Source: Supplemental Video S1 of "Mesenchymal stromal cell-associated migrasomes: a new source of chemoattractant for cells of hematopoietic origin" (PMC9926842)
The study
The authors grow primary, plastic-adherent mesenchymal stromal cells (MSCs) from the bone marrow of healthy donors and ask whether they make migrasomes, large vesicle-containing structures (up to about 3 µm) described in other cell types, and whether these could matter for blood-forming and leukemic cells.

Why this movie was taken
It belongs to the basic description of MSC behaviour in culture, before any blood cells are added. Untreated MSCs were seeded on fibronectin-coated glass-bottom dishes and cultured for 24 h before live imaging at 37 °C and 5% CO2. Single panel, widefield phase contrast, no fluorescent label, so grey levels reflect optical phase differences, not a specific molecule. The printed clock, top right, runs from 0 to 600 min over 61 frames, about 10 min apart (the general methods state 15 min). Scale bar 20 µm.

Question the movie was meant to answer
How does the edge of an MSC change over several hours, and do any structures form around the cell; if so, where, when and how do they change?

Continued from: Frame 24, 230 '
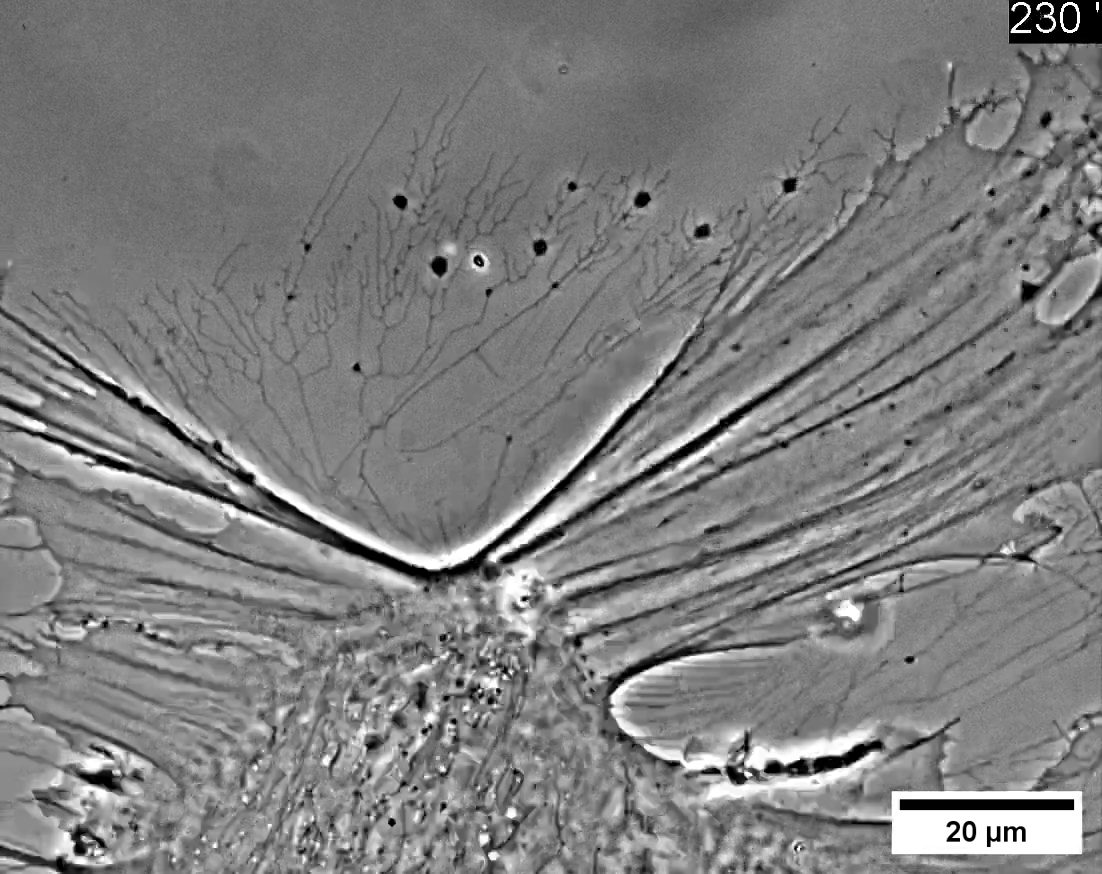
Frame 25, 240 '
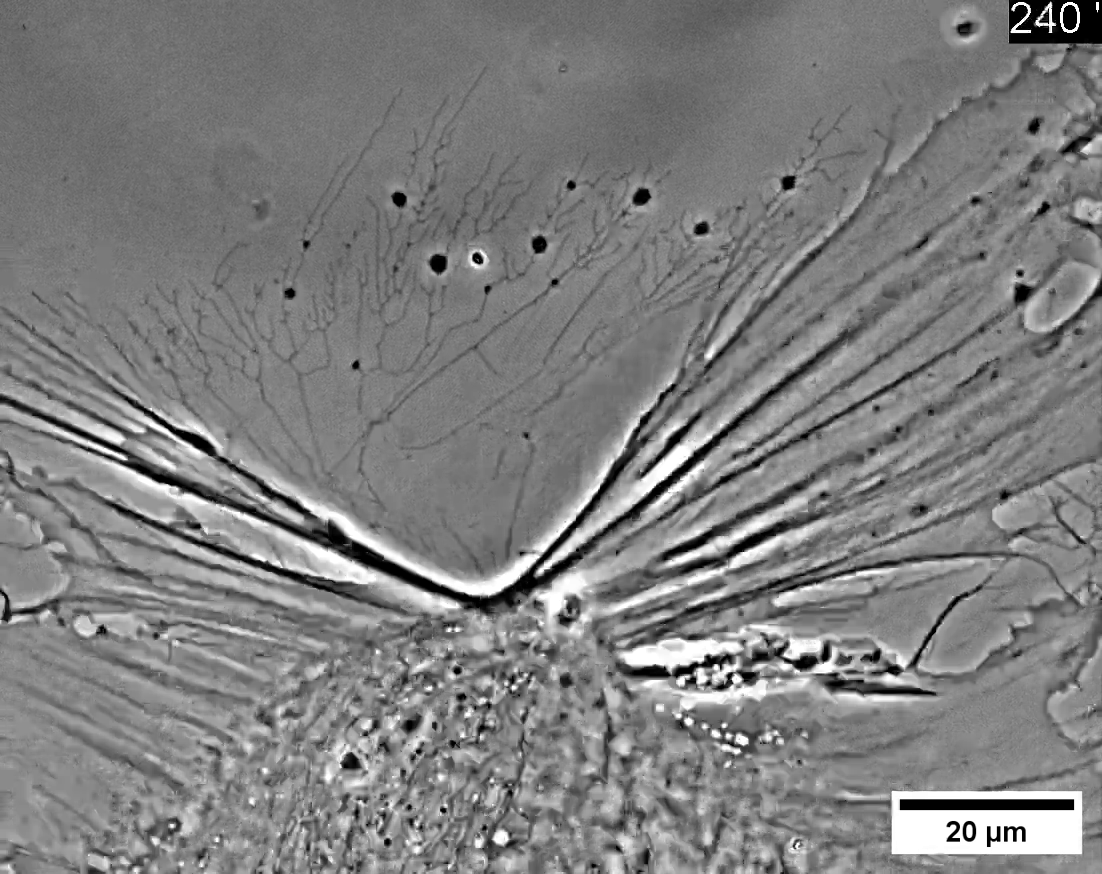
The stromal cell starts hauling its arc away from the fibre network again, after a standstill, while it closes other gaps. The arc moved another 3–4 µm and now meets two straighter, tenser cords. Dark bulges on the left cord are probably cytoplasm gathering as it thins, and slits between the right-hand bundles suggest the next strips are separating.

The deep right bay largely closed within 10 min. Its lower margin shifted up by roughly 10 µm, and a thick, granule-bearing ridge now lies against the upper strips, linked by a kinked fibre to the far edge. Such speed and bulk suggest that a tethered margin was pulled or recoiled across, although fast respreading could contribute. Lamella also filled the lower-left bays and an upper-right hole.

The seven vesicles hold their places, and most are unchanged. One small swelling at the left of the network has grown to just over 1 µm, adding a migrasome candidate. A dark body on a fibre tip nearer the arc shifted about 2 µm, so that site is not firmly anchored.

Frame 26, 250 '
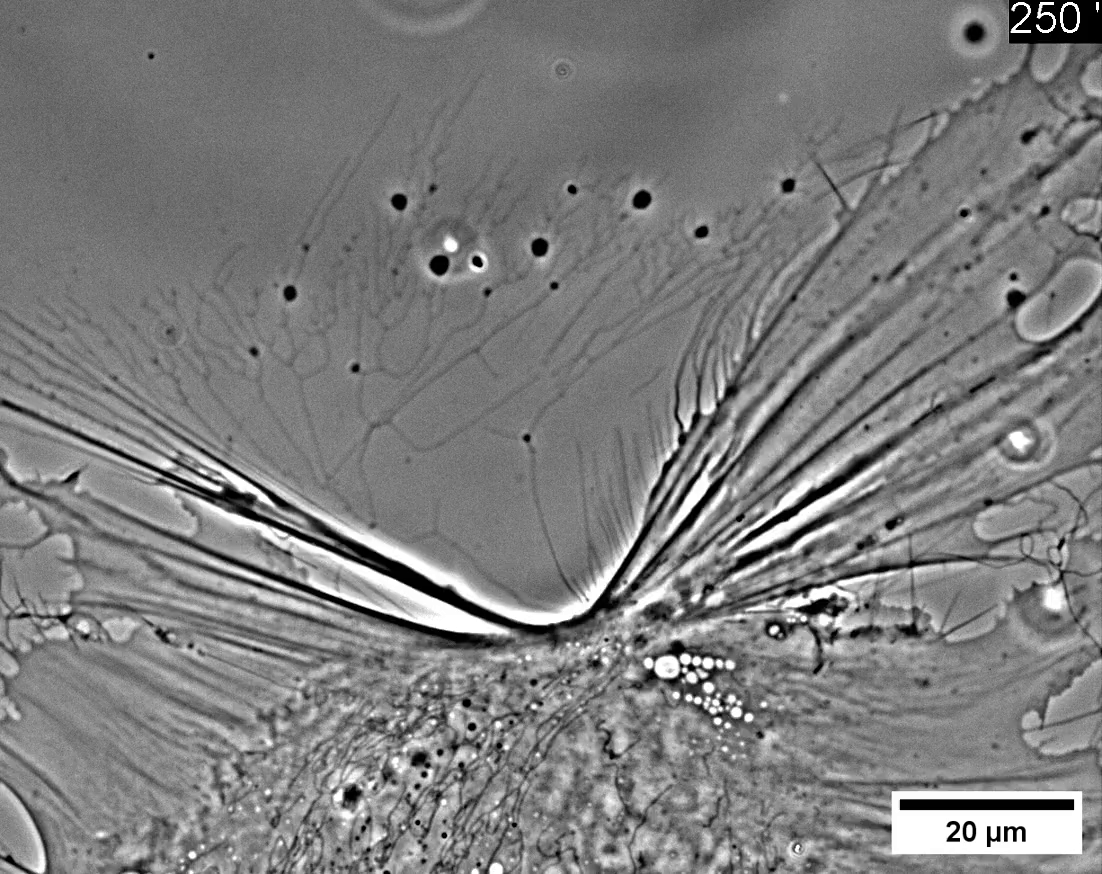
The cell is now making retraction fibres along a second front, the inner edge of the right-hand strands. This edge slid sideways by roughly 5–7 µm and left a comb of fine, nearly parallel tethers, with small scalloped bays between thicker ones higher up. The arc's lowest point sank another 3 µm and shifted to the right, probably because tension between left and right anchors was redistributed as the outermost left cord thinned to fibres. That cord's two dark bulges are no longer where they were, so its cytoplasm may be draining toward the body.

The dark body nearest the arc stayed put while its tether lengthened and swung with the edge, so this site still bears load, despite its earlier shift.

The thick ridge in the former right bay has largely flattened into the lamella. Its granules resolve as round, phase-bright beads, perhaps lipid droplets or vacuoles, partly because focus is sharper.

Vesicle formation spreads leftward along the old network: the newest swelling there widens from about 1.3 to 1.7 µm, and another, about 1 µm wide, becomes distinct beyond it on a fibre the margin has just uncovered. The original seven hold their places with little change. The fresh comb carries no obvious vesicles, as expected if swelling lags behind retraction.

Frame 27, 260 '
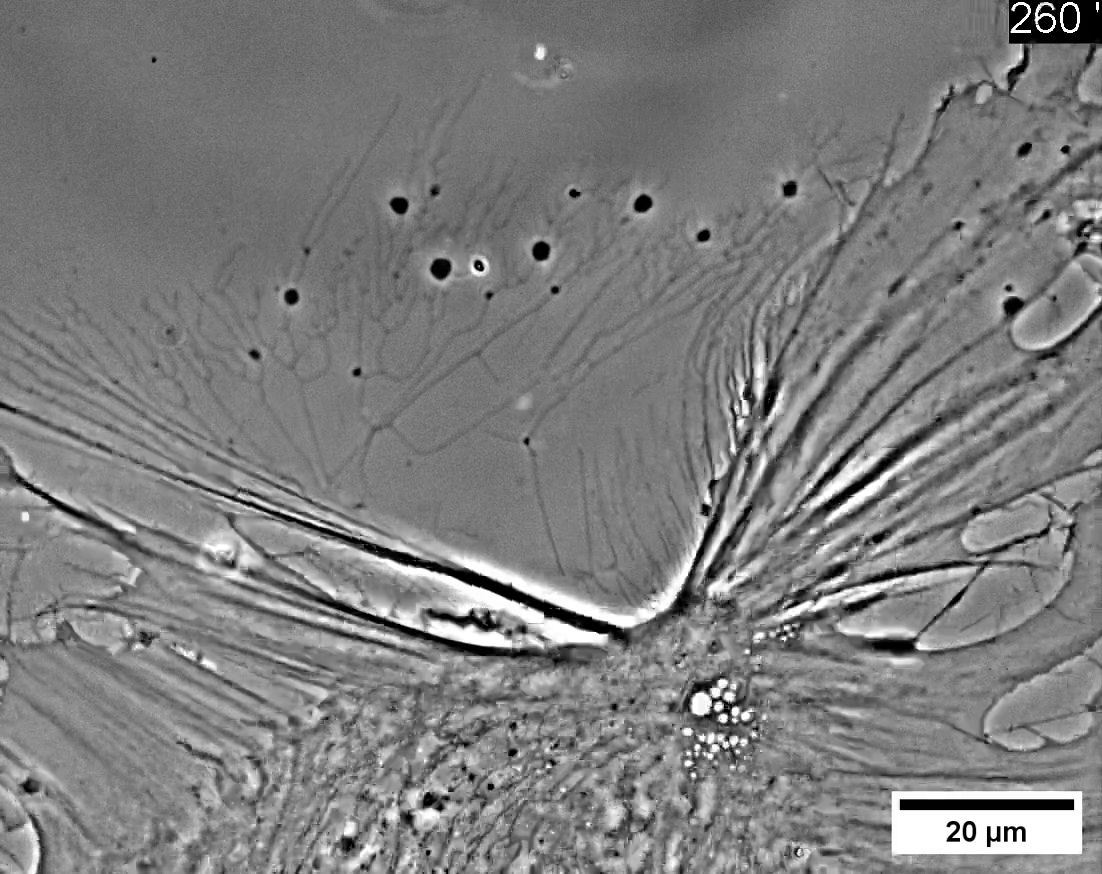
The cell's pull has turned sideways: the second front is now retreating faster than the arc is sinking. The inner edge of the right-hand strands slid another 5–7 µm away from the old network, and the arc's lowest point moved about 11 µm the same way but barely deeper. The comb has lengthened into a broad field of parallel fibres, confirming that they are drawn out as this edge withdraws. The bead-like granules shifted about 5 µm in roughly the same direction, so deeper cytoplasm is probably being pulled along too.

Between the two left cords, lamella has opened into a long slit containing a dark, ragged strand, perhaps collapsed cytoplasm. The right bay has reopened, crossed by tethers, so its closure was temporary.

The dark body nearest the arc holds still while its tether has straightened. The tether's base now fades short of the arc, so it may be detaching or shifting onto side branches. The established vesicles show no clear growth, and no convincing new ones mark the comb.

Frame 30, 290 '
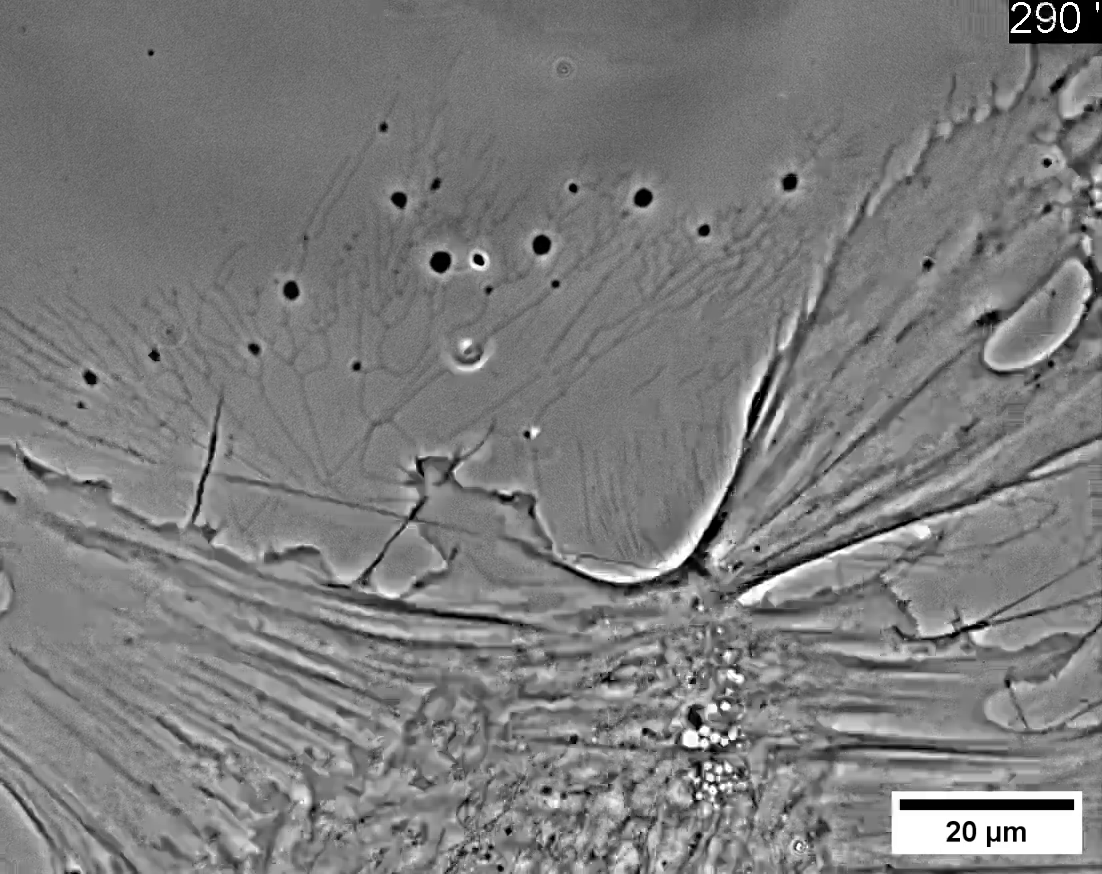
The cell's left side has switched from hauling to respreading. By 270 min most of the taut upper-left cord is gone, only a thick inner stub remains, and the arc's corner has shifted toward the right-hand strands. The cord probably lost tension, by slipping, breaking or being absorbed into lamella. A scalloped lamella then fills the slit and, by 280 min, pushes a ruffled lobe toward the old network, presumably by actin assembly. The arc's lowest point now lies about 6 µm nearer that network, so its steady retreat has reversed for now.

The right-hand strands have flattened into a more continuous sheet, suggesting relaxation, though their inner edge still slid a few micrometres at its upper end. The comb stays behind without obvious vesicles.

Established vesicles hold position without clear growth. New dark bodies, about 1–1.5 µm, appear on left-hand fibres and near one distant fibre tip by 280–290 min. They are migrasome candidates, but their abrupt appearance also fits settled debris, like the round, bright-rimmed body newly seen among the fibres.

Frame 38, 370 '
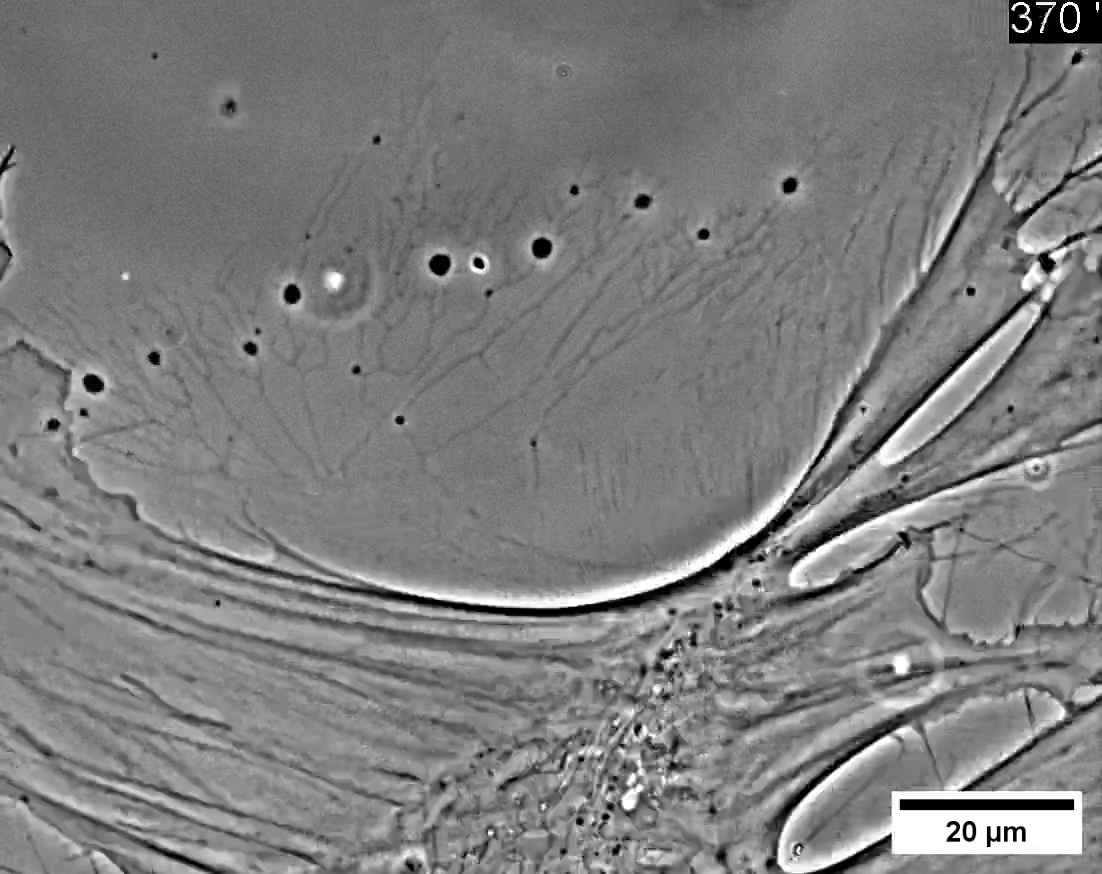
The cell's respreading toward the fibre network has failed, and its margin is again a tension-bearing concave arc. By 300 min the ruffled lobe had collapsed to branched tethers; by 320 min the slit behind it had opened and the edge fused into one smooth curve. Stress fibres run parallel to the widened arc, suggesting that actomyosin now carries load between two distant anchors. The arc deepened only about 3 µm, so tension may be nearly balanced.

The right-hand strands narrowed again, their inner edge sliding 10–12 µm and leaving fresh fibres, while bays deepened between bundles. From 340 min the granule column slants toward these strands, probably dragged by the same pull. At the far left, lamella advanced about 12 µm onto the network.

Two of the original vesicles lost volume in one step. Between 290 and 300 min both shrank sharply, one from about 2.2 to 1.6 µm, where it stayed; the other, an upper one, fell to 1.3 µm and had gone by 330 min. Their neighbours kept their size, so this is probably leakage, rupture or detachment, not focus. The leftmost body enlarged to roughly 2 µm, strengthening its candidacy. The bright-rimmed body had gone by 300 min, supporting debris.

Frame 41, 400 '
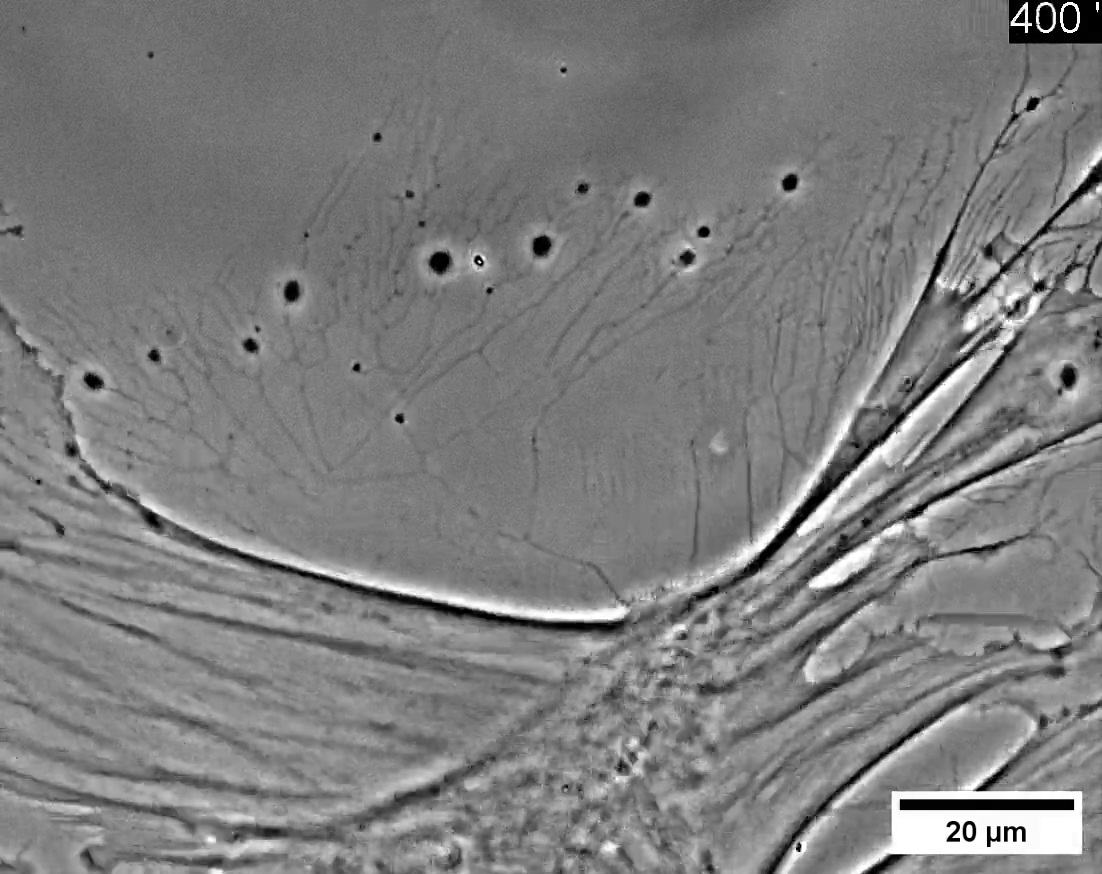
The margin has stopped bearing load as one continuous arc and now bends at a corner. Between 380 and 390 min the arc's right segment lost its thick, smooth rim and became a low, finely serrated edge, suggesting relaxation and weak local respreading; the left segment stayed taut and ends at a tethered corner. A curved border now runs from this corner past the granular body. It may be a contractile bundle or an overlapping neighbour's edge; if the latter, the arc attributed to one cell was shared by two. Softer focus on the granules prevents a decision.

Tension persists beyond the corner. The upper right-hand strand tore back about 10 µm, leaving fresh tethers, and the right bay cut roughly 13 µm inward. A few comb fibres became more distinct, perhaps as they took load.

Established vesicles hold position without clear growth. Two small dark bodies persist from 390 min; a larger, haloed one appears abruptly at 400 min, so debris remains possible.

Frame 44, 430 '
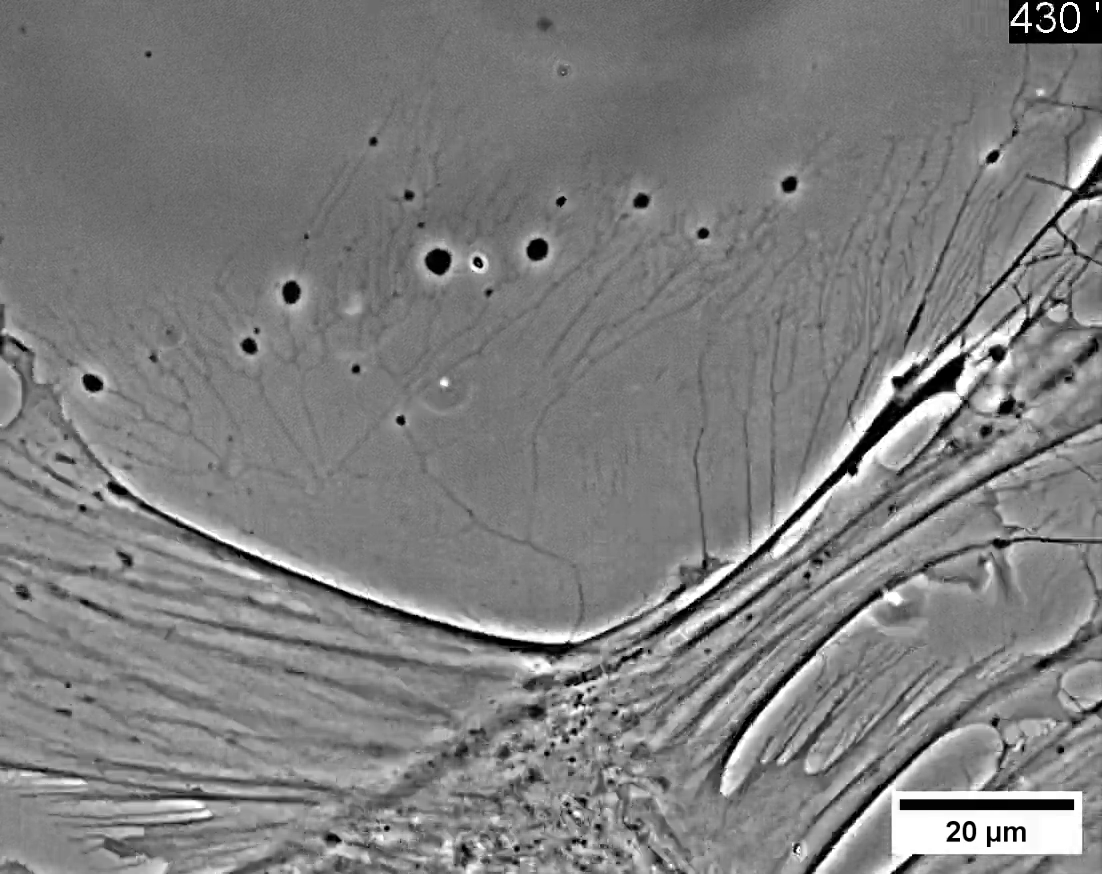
The margin is carrying load as one line again, so the relaxation at its right segment was brief. The serrated edge has smoothed except for a small ruffle at one tether's base, and the corner slid about 6 µm left and 3 µm deeper. The tether's base moved with it, showing that the tether is attached to the moving edge.

The thin web of the upper right-hand strand has collapsed into a thick dark cord, its tip retreating about 12 µm, probably as actomyosin gathers cytoplasm once outer adhesions yield. The dark body on its tether was drawn inward about 7 µm, so it is not a substrate-fixed vesicle. The right bay refilled partly, then cut roughly 17 µm inward, with parallel slits opening beside it.

The haloed body had gone by 410 min, favouring debris. Most vesicles hold position; the largest look slightly bigger, but focus is sharper. One left-hand candidate faded by 430 min and a small upper one shifted about 3 µm, so not every site is stable. The curved border is now a granule-lined band and remains unresolved.

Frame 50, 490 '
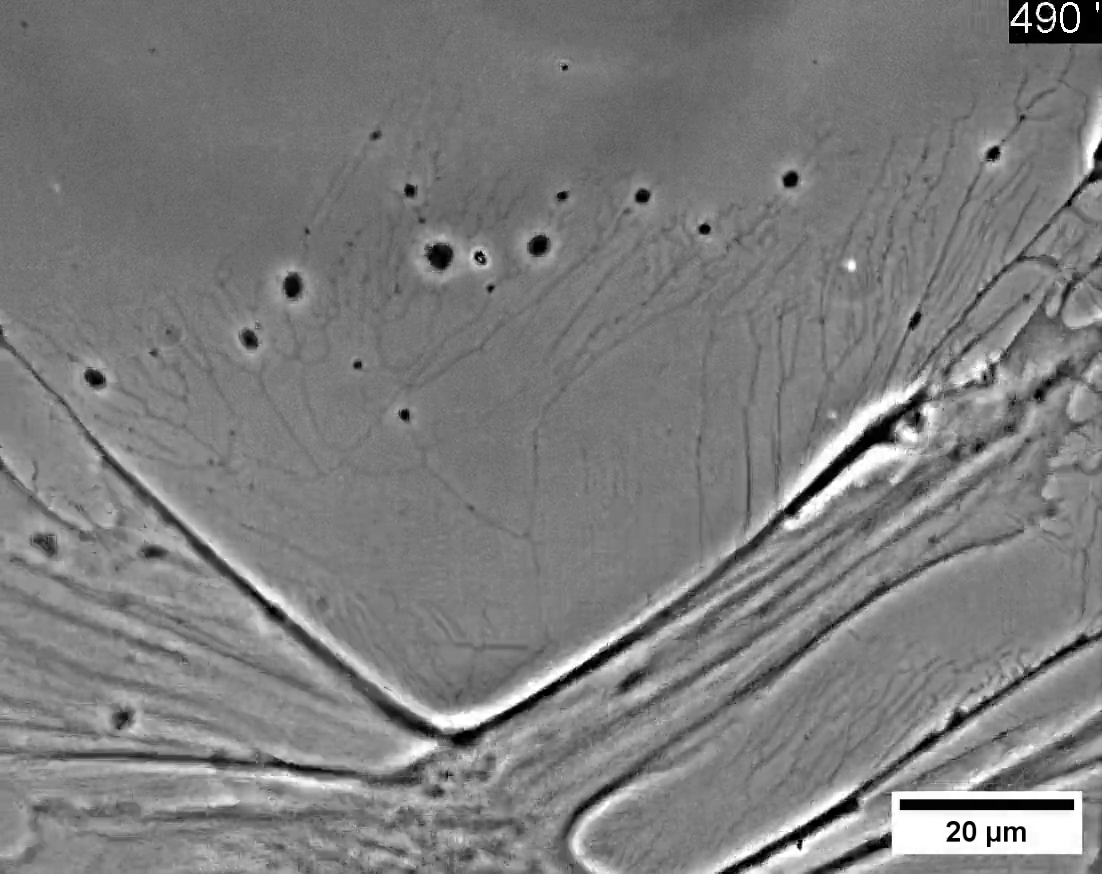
The cell is hauling again, and the load is focusing onto one point: the shallow arc has sharpened into a V of two straight, thick cables. Its apex slid about 12 µm left by 470 min, then mainly deepened, reaching about 11 µm below its 430 min level. The granules recede with it, so actomyosin is probably drawing the cell body downward between distant anchors, though focus has also shifted. A lower-left slit has reached the apex, narrowing the left lamella into a wedge, while a bay opened at its outer end. The right bay's slits fused by about 450 min, and it cut another 19 µm inward, leaving fine fibres.

The branched tether once attached to the apex lost visible contact around 450 min, yet its dark body stays in place, consistent with substrate anchorage. Fresh fibres trail the moving edge. The upper-right cord slid roughly 6 µm inward, and a swelling about 1 µm wide remains on its thinned tether, a new migrasome candidate. Established vesicles persist without clear growth.

